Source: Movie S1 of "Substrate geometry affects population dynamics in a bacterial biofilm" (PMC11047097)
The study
The authors grow Escherichia coli biofilms in microfluidic wells (each 100 × 100 µm and 7 µm deep) whose bottom edge is either flat or sine-shaped, and ask how the shape of the surface bears on the population dynamics of genetic variants.

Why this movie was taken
It is the basic experiment with two similarly fit strains of the biofilm-forming strain 83972, inoculated as a 1:1 mixture. One strain expresses mKate (a red protein, shown in magenta) and the other GFP (green). LB medium flows through a main channel at the open side of the wells and trims excess biofilm; 25 °C. Wide-field epifluorescence. Twenty wells are shown in 5 rows of 4, with the bottom edge of each well towards the bottom of its panel. Judging by the frames, the top row is flat-bottomed and the undulation period increases down the lower rows; exact periods and amplitudes are not labelled. White numbers appear to be well identifiers. The printed clock runs from 0 to 5 days 23 h, about 30 min per frame if evenly spaced. No scale bar.

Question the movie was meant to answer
How are the two strains distributed within the wells over time, and does this depend on the shape of the bottom?

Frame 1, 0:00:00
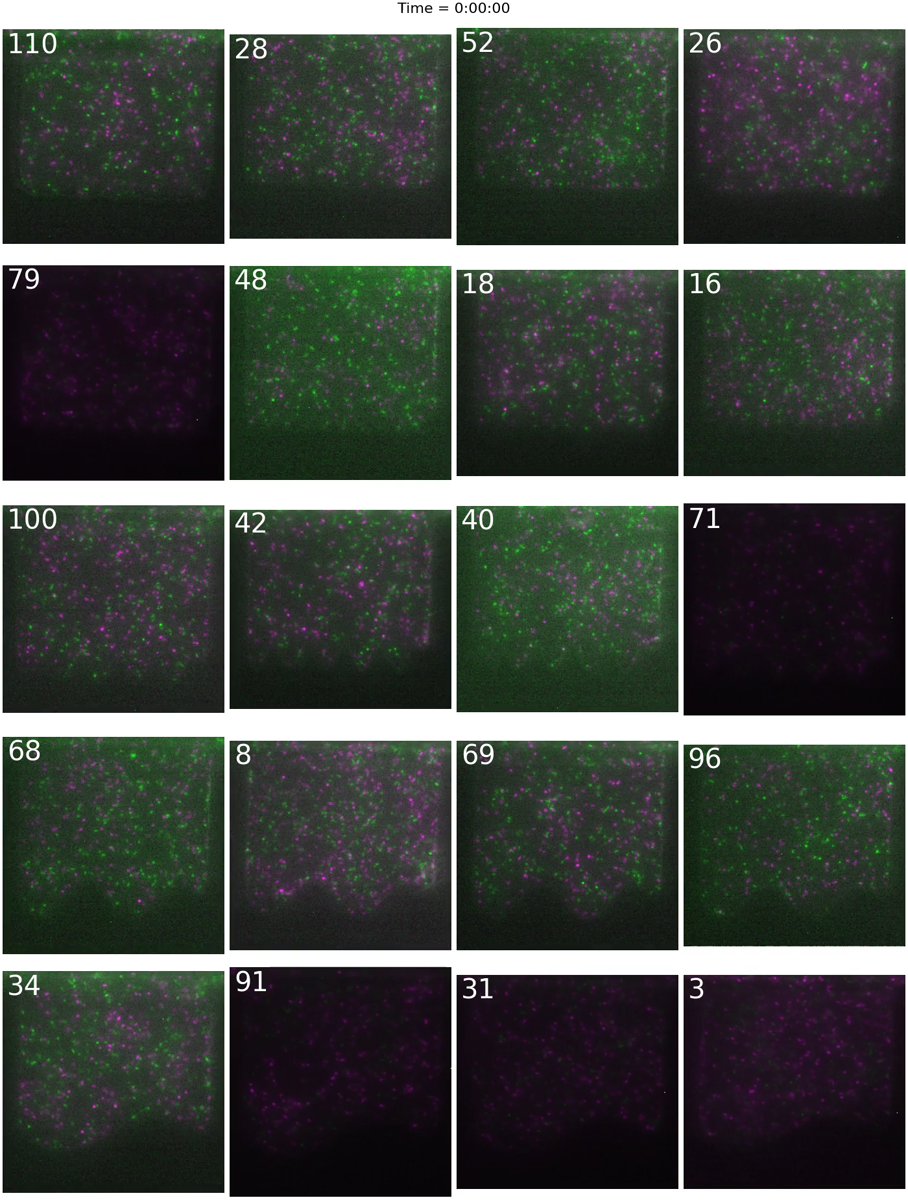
Each well is a small dead-end chamber holding two E. coli 83972 strains of similar fitness, one making mKate and the other GFP. Cells grow and divide on LB that enters from the main channel at the open side. Once a well is packed, growth has only one way out, so the population should push toward the channel, where flow trims the excess. In such dead-end populations, cells at the closed end tend to become the ancestors of later residents, because descendants of cells nearer the mouth are expelled. With little fitness difference, chance and position should largely decide which lineages persist. The experiment asks whether a wavy floor changes this, perhaps because its pockets shelter cells from the outward push.

For now the wells are newly seeded and far from packed. Both strains appear as separate points, single cells or very small clusters, with dark gaps between them, and they are intermixed down to the floor, including inside the pockets of wells 8 and 69. No single-strain domains have formed. The local mix varies by chance: well 26 looks richer in mKate cells. In dim wells such as 79, 71 and 31, GFP cells are hard to see, but display scaling differs between wells, so brightness cannot give strain ratios.

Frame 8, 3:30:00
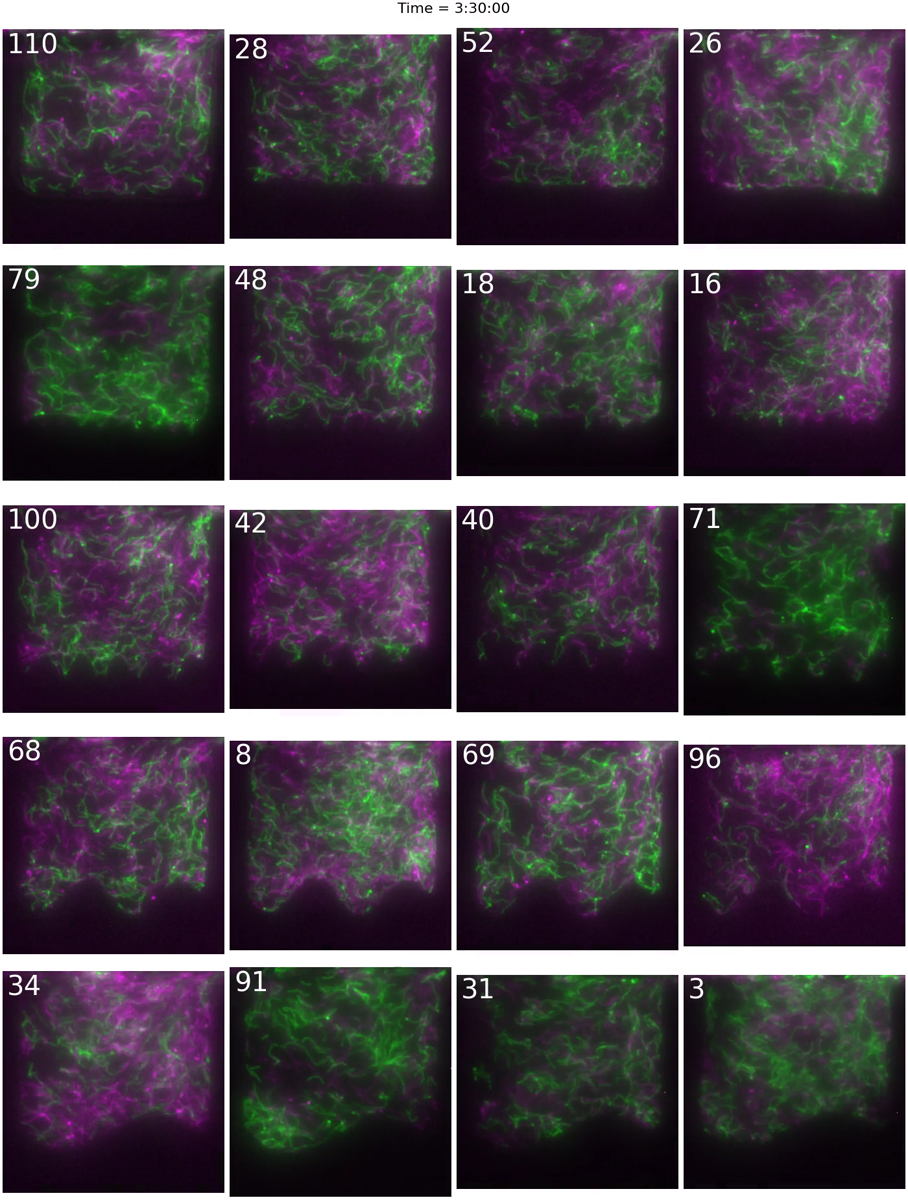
Both strains have left lag and are growing as long chains: descendants stay joined or lie end to end instead of dispersing, so each founder becomes a thread of one marker. Cells remained points or short rods through the first hour, were clearly longer by 2 h, and by 3:30 form winding threads many cell lengths long, as expected from exponential growth. Filamentation without division could look similar at this resolution, but 83972 is known to form chains in biofilms, and in E. coli K-12 the adhesin Ag43 holds such chains together.

Chaining begins to build clonal patches, yet threads of the two strains still cross and dark gaps remain, so outward crowding has probably not begun to sort lineages. Chains occupy the floor pockets of wells 8, 69 and 91, with no clear effect of floor shape. GFP chains now stand out in wells 79, 71 and 31, so those wells were not mKate-only; well-wide swings in marker balance between neighbouring times are display scaling, not takeover.

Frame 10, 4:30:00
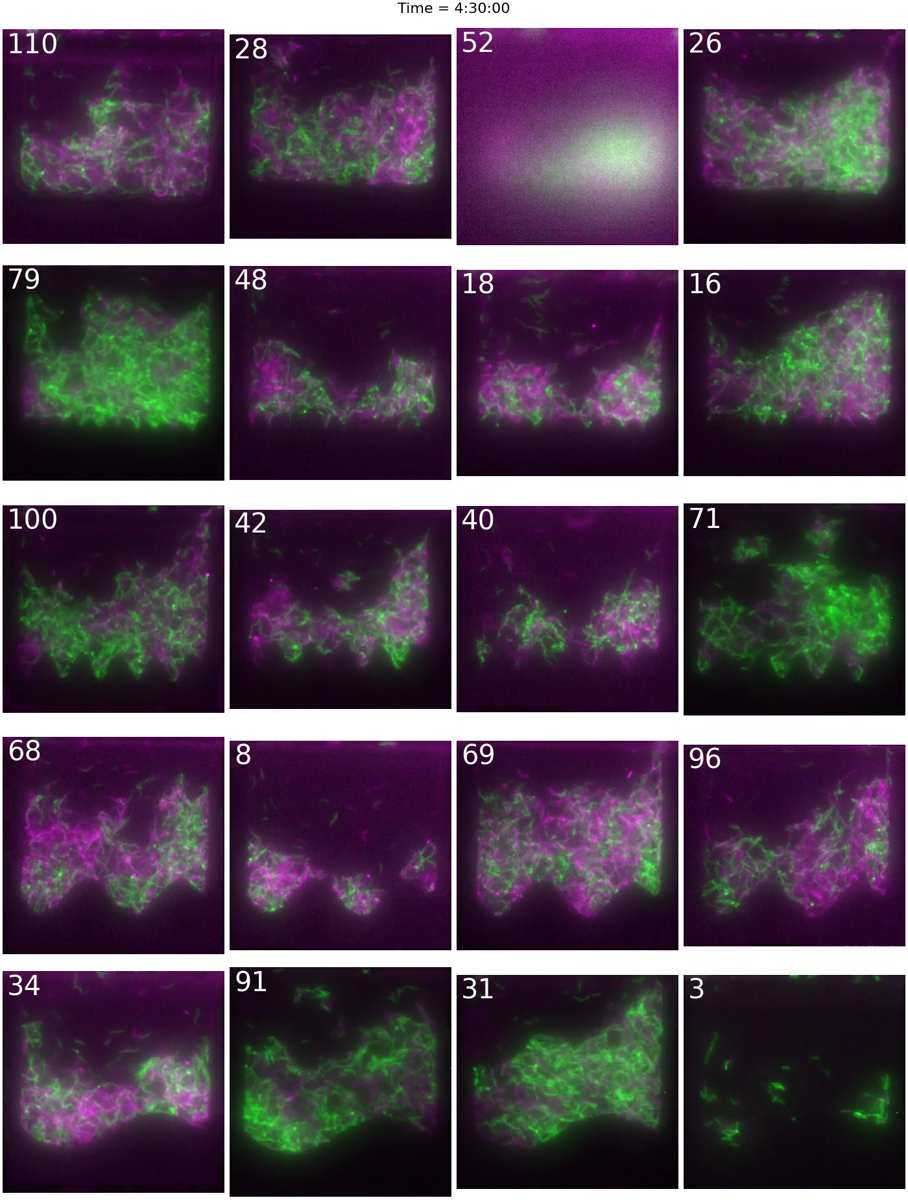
Most wells lose cells before growth has packed them, while the chains that stay draw together into dense mats at the closed end. Wells 8 and 3 had emptied most of their area by 4:00, and by 4:30 nearly all other readable wells have lost their channel-side cover: about half of the covered area in wells 48, 18 and 40, but only 15-20% in wells 28, 26, 79 and 69. In those last wells total marker signal changes little as the mat shrinks, so compaction probably explains much of it; adhesin self-association is known to set how tightly E. coli aggregates pack [PMC8993888]. Elsewhere flow probably sheared away loosely held chains. Near-synchrony suggests a shared cause, perhaps a change in flow or chains of the same age becoming cohesive together; active dispersal would probably be less coordinated.

The survivors are now the likely founders. Both strains remain intermixed in most wells, so loss has not obviously favoured either marker. In well 8 cells persist almost only in floor pockets, consistent with shelter, but finely undulated wells 48 and 18 keep cells mainly in their corners, and well 3 is nearly empty despite its curved floor. Visible survivors there are GFP cells, though dim mKate cells could be missed. Well 52 is out of focus.

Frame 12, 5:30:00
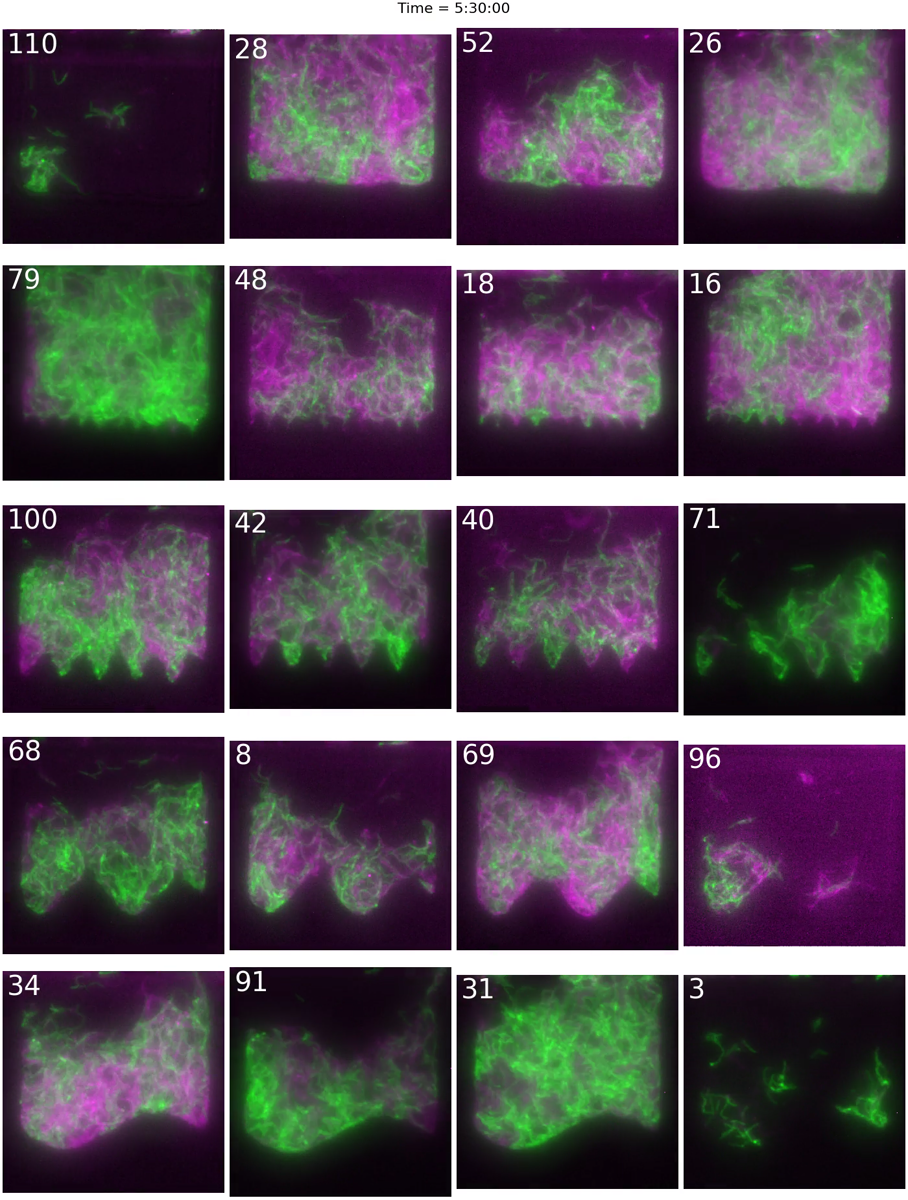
Survivors are refilling the wells by growing in place while other wells still lose whole mats. In wells 8, 18, 40 and 48 the clusters thicken, merge and advance toward the channel, and well 40's mat nearly doubles in area within the hour. Wells 28, 26, 79 and 16 are now filled nearly to the mouth, so further growth there should begin expelling channel-side cells.

Well 110 drops by 5:00 from a broad mixed mat to a few clusters in which GFP dominates, mainly in a closed-end corner; well 96 keeps a mixed cluster in one pocket and a small mKate remnant, and well 71 shrinks by half. The mats of wells 68, 69 and 91 also draw back and thicken before regrowing, which again looks partly like compaction. These later losses weaken the idea of one synchronous flow event: entangled mats probably peel off well by well. In a companion recording from this study one well empties between 9 and 10 h while its three neighbours stay full, which shows that loss can be local. Founder composition is then partly chance.

Local growth enlarges single-marker patches, such as mKate in well 48 and GFP in a pocket of well 42, but mixing remains extensive.

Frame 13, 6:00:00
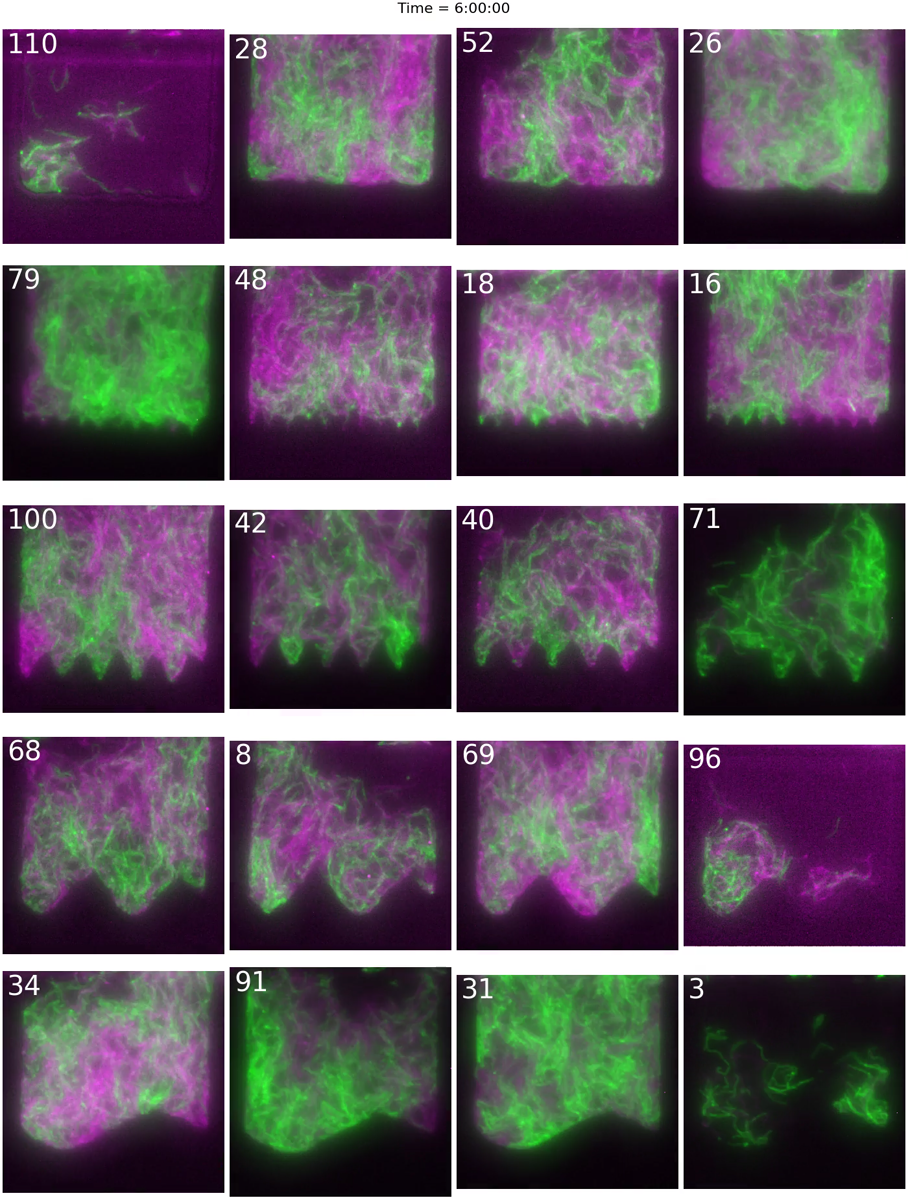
The surviving mats now push from the closed end to the channel, so most wells are close to the point where growth must be paid for by expulsion. In this half hour the populations of wells 48, 18, 68, 100 and 42 reach or nearly reach the mouth, and well 8's advances fastest along one side wall. In wells 48, 40 and 8 mat area has grown about 1.3- to 1.4-fold each half hour since 5:00, which exponential growth with roughly a one-hour doubling time would give without further settlement. Open meshes appear between chains in wells 52, 40 and 71, so elongating chains probably also buckle and loosen the mat.

Floor pockets keep their occupants: both GFP-rich pockets in well 42 persist, and one now extends outward as a broader patch. In well 8 an mKate patch spreads above a GFP-rich pocket tip, with chains slanting toward the channel, suggesting outward strain.

Wells 110, 96 and 3 regrow slowly from few chains. Well 110's remnant now visibly includes mKate chains beside the GFP ones, so both strains survived its loss.

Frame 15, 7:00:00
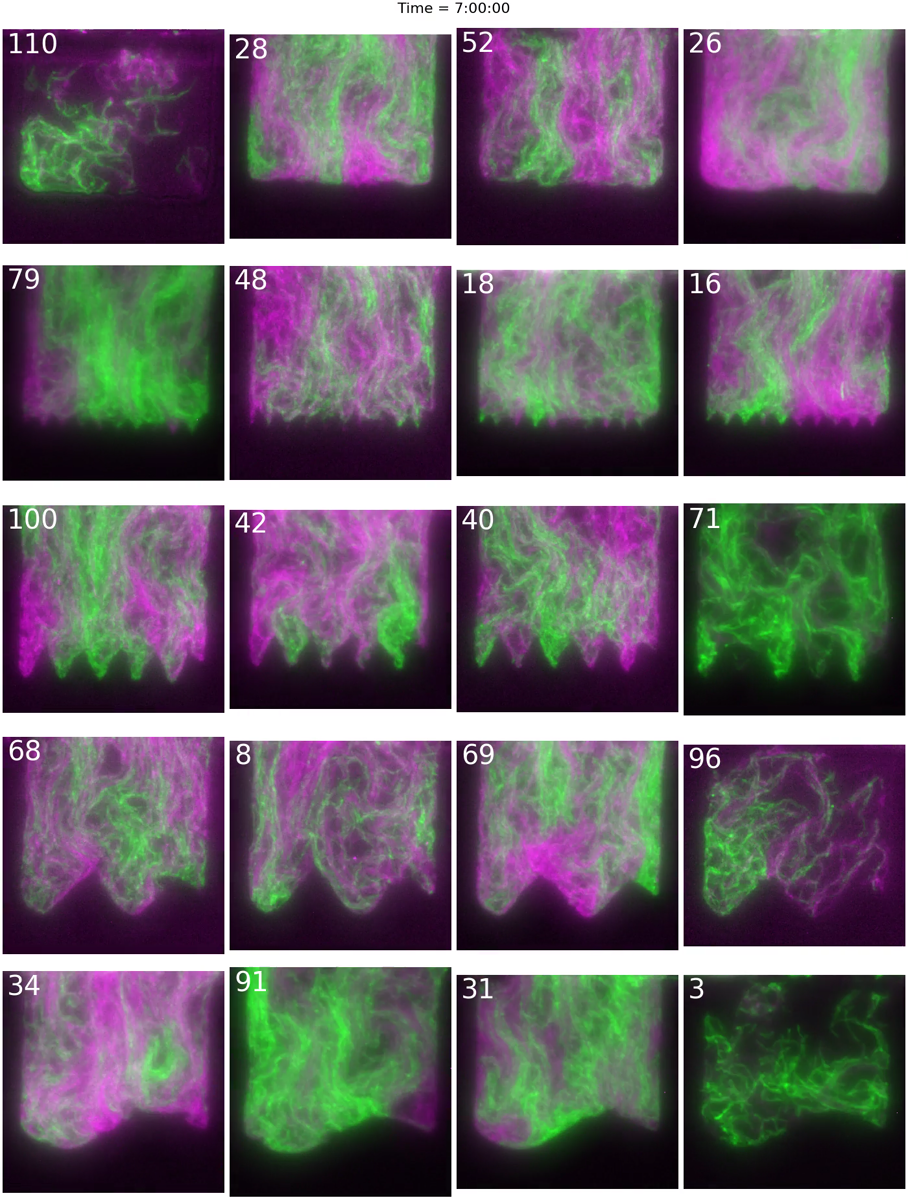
Wells that are now full have begun venting growth through the mouth, and this outward push combs the tangled chains into streams. In wells 28, 52, 79, 100 and 34, randomly oriented chains have turned along the closed-end-to-mouth axis, and mixed patches have stretched into ragged single-marker streaks. Every dividing cell adds to the displacement of those ahead of it, so speed should rise toward the channel. That fits the chains staying curlier near the floor in wells 48 and 68. Wells 110, 96 and 3 still have free space, and their chains spread as loose loops without this alignment, which supports crowding as the cause.

Floor cells now seed the streaks: the GFP-rich pocket in well 42 feeds a plume, and an mKate patch beside the ridge in well 69 enlarges. Neighbouring pockets in well 40 differ in marker, hinting at local retention, but flat wells 28 and 52 form streaks too, so streaming does not require undulations.

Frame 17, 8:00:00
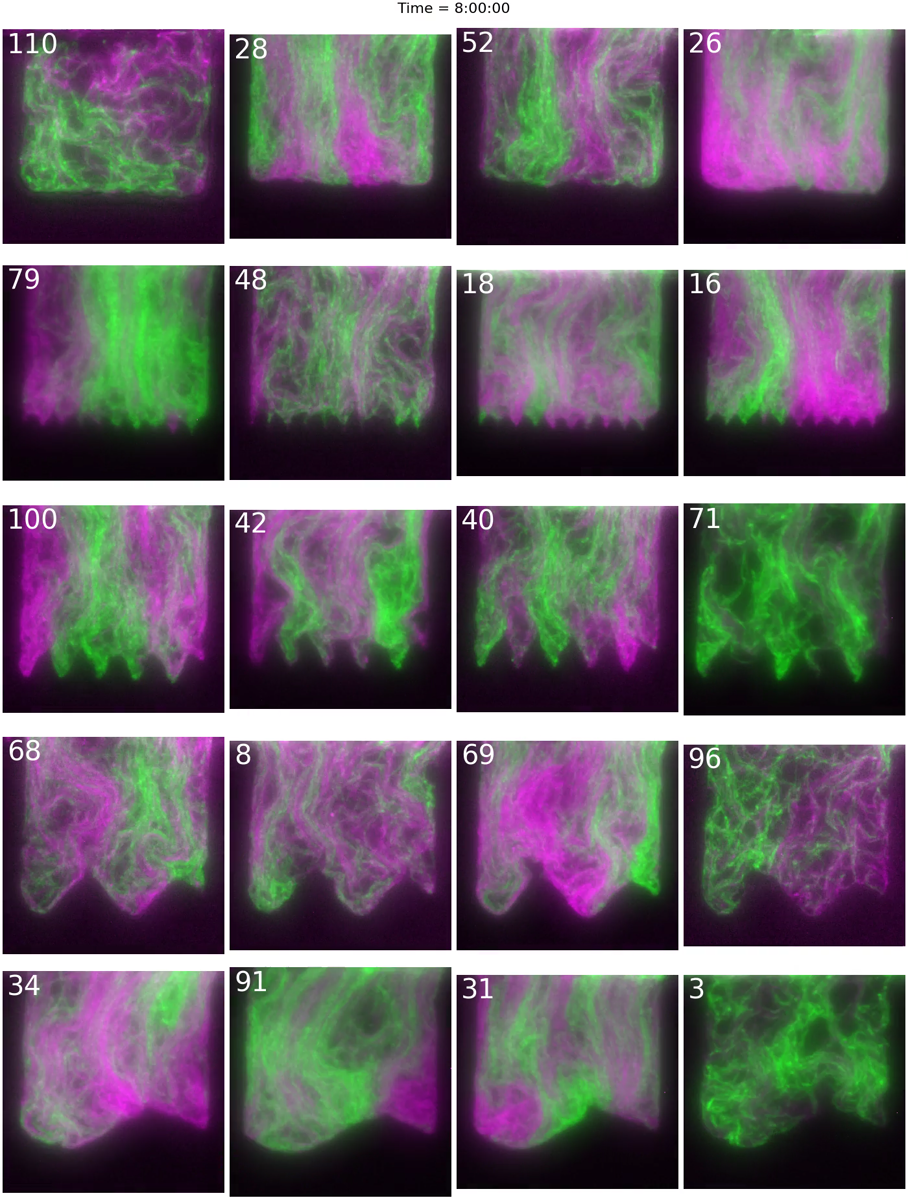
Growth in the packed wells is now carrying whole clonal patches out through the mouth, while patches rooted at the floor stay. Well 34's looped GFP patch moves from mid-well to near the channel, about 30 µm judged from well width, and well 69's mKate patch shifts similarly outward. Roughly doubling its distance from the floor in an hour is what uniform growth with about a one-hour doubling time would give. mKate patches near the mouths of wells 40 and 48 have largely gone, presumably flushed, so abundance there bought little persistence.

Floor residents gain instead: mKate patches enlarge in a pocket of well 31 and a corner of well 91, and GFP persists in corner pockets of wells 42 and 69. Pocket-rooted plumes stand out in well 71.

Wells 110, 96 and 3 have nearly refilled, still loosely tangled. Well 110's GFP chains mostly hold the floor, with mKate nearer the mouth; in well 96 each pocket is dominated by a different strain. Both arrangements reflect where the survivors sat.

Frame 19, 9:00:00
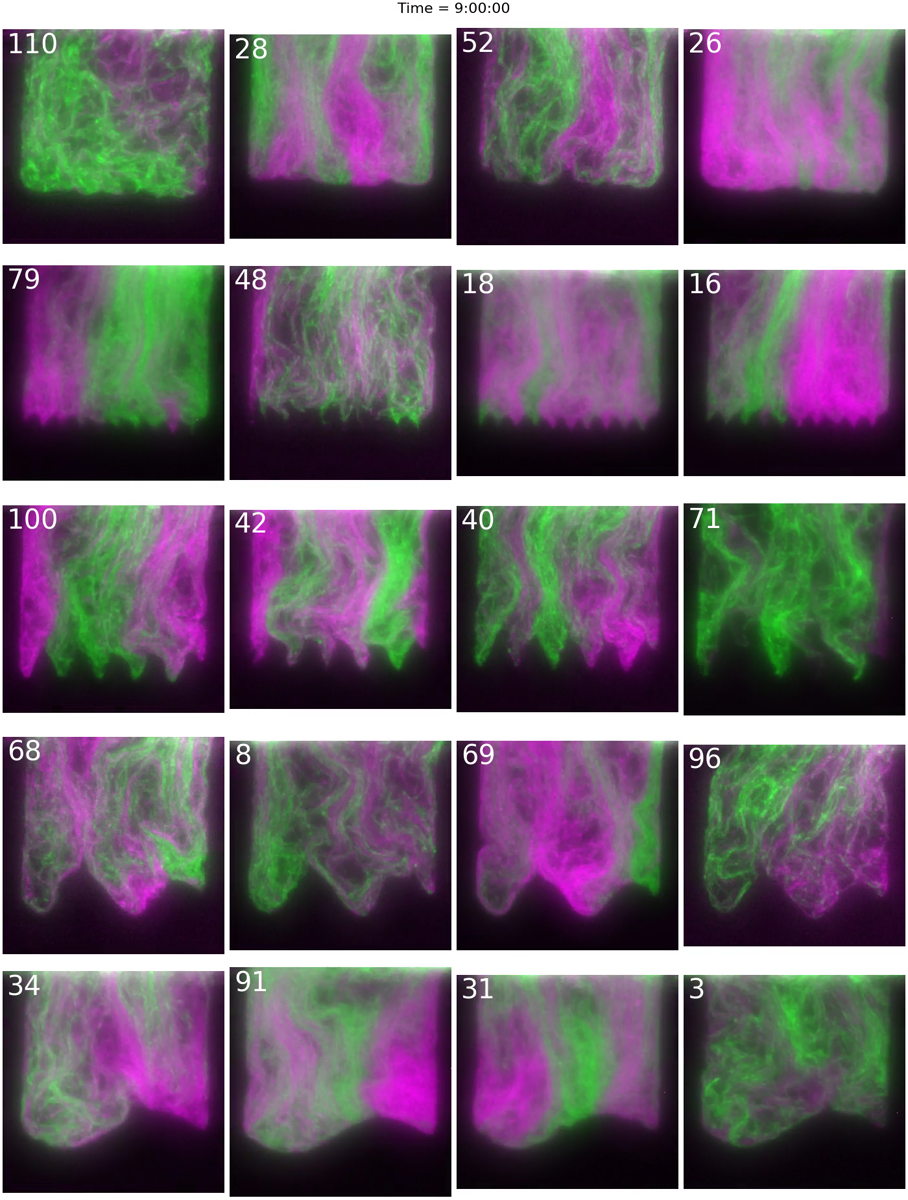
Lineages at the closed end are now replacing what lies ahead of them, so ownership of the floor is being converted into ownership of whole columns. In well 91 the mKate corner patch expands into a column reaching the mouth, while the sparsely filled region is carried out ahead of it. In well 110 the floor-holding GFP chains advance toward the channel as mKate retreats. GFP patches near the mouths of wells 34 and 8 have gone, while well 8's GFP pocket fills and feeds a stream.

Well 28 shows the same conversion without any pocket: its mKate patch, confined to the floor half of the well at 8:00, now stretches to the mouth, bulging in mid-well above a narrower base that stays on the flat floor. Floor contact therefore matters there more than an undulation does. Pocket patches in wells 42 and 69 persist, consistent with shelter, though without a comparable flat-floor loss that is weak evidence.

Well 96's chains now slant toward the mouth as it packs, supporting crowding as the aligner. Streams in wells 8, 42 and 68 bend into folds, probably because elongating chains buckle.

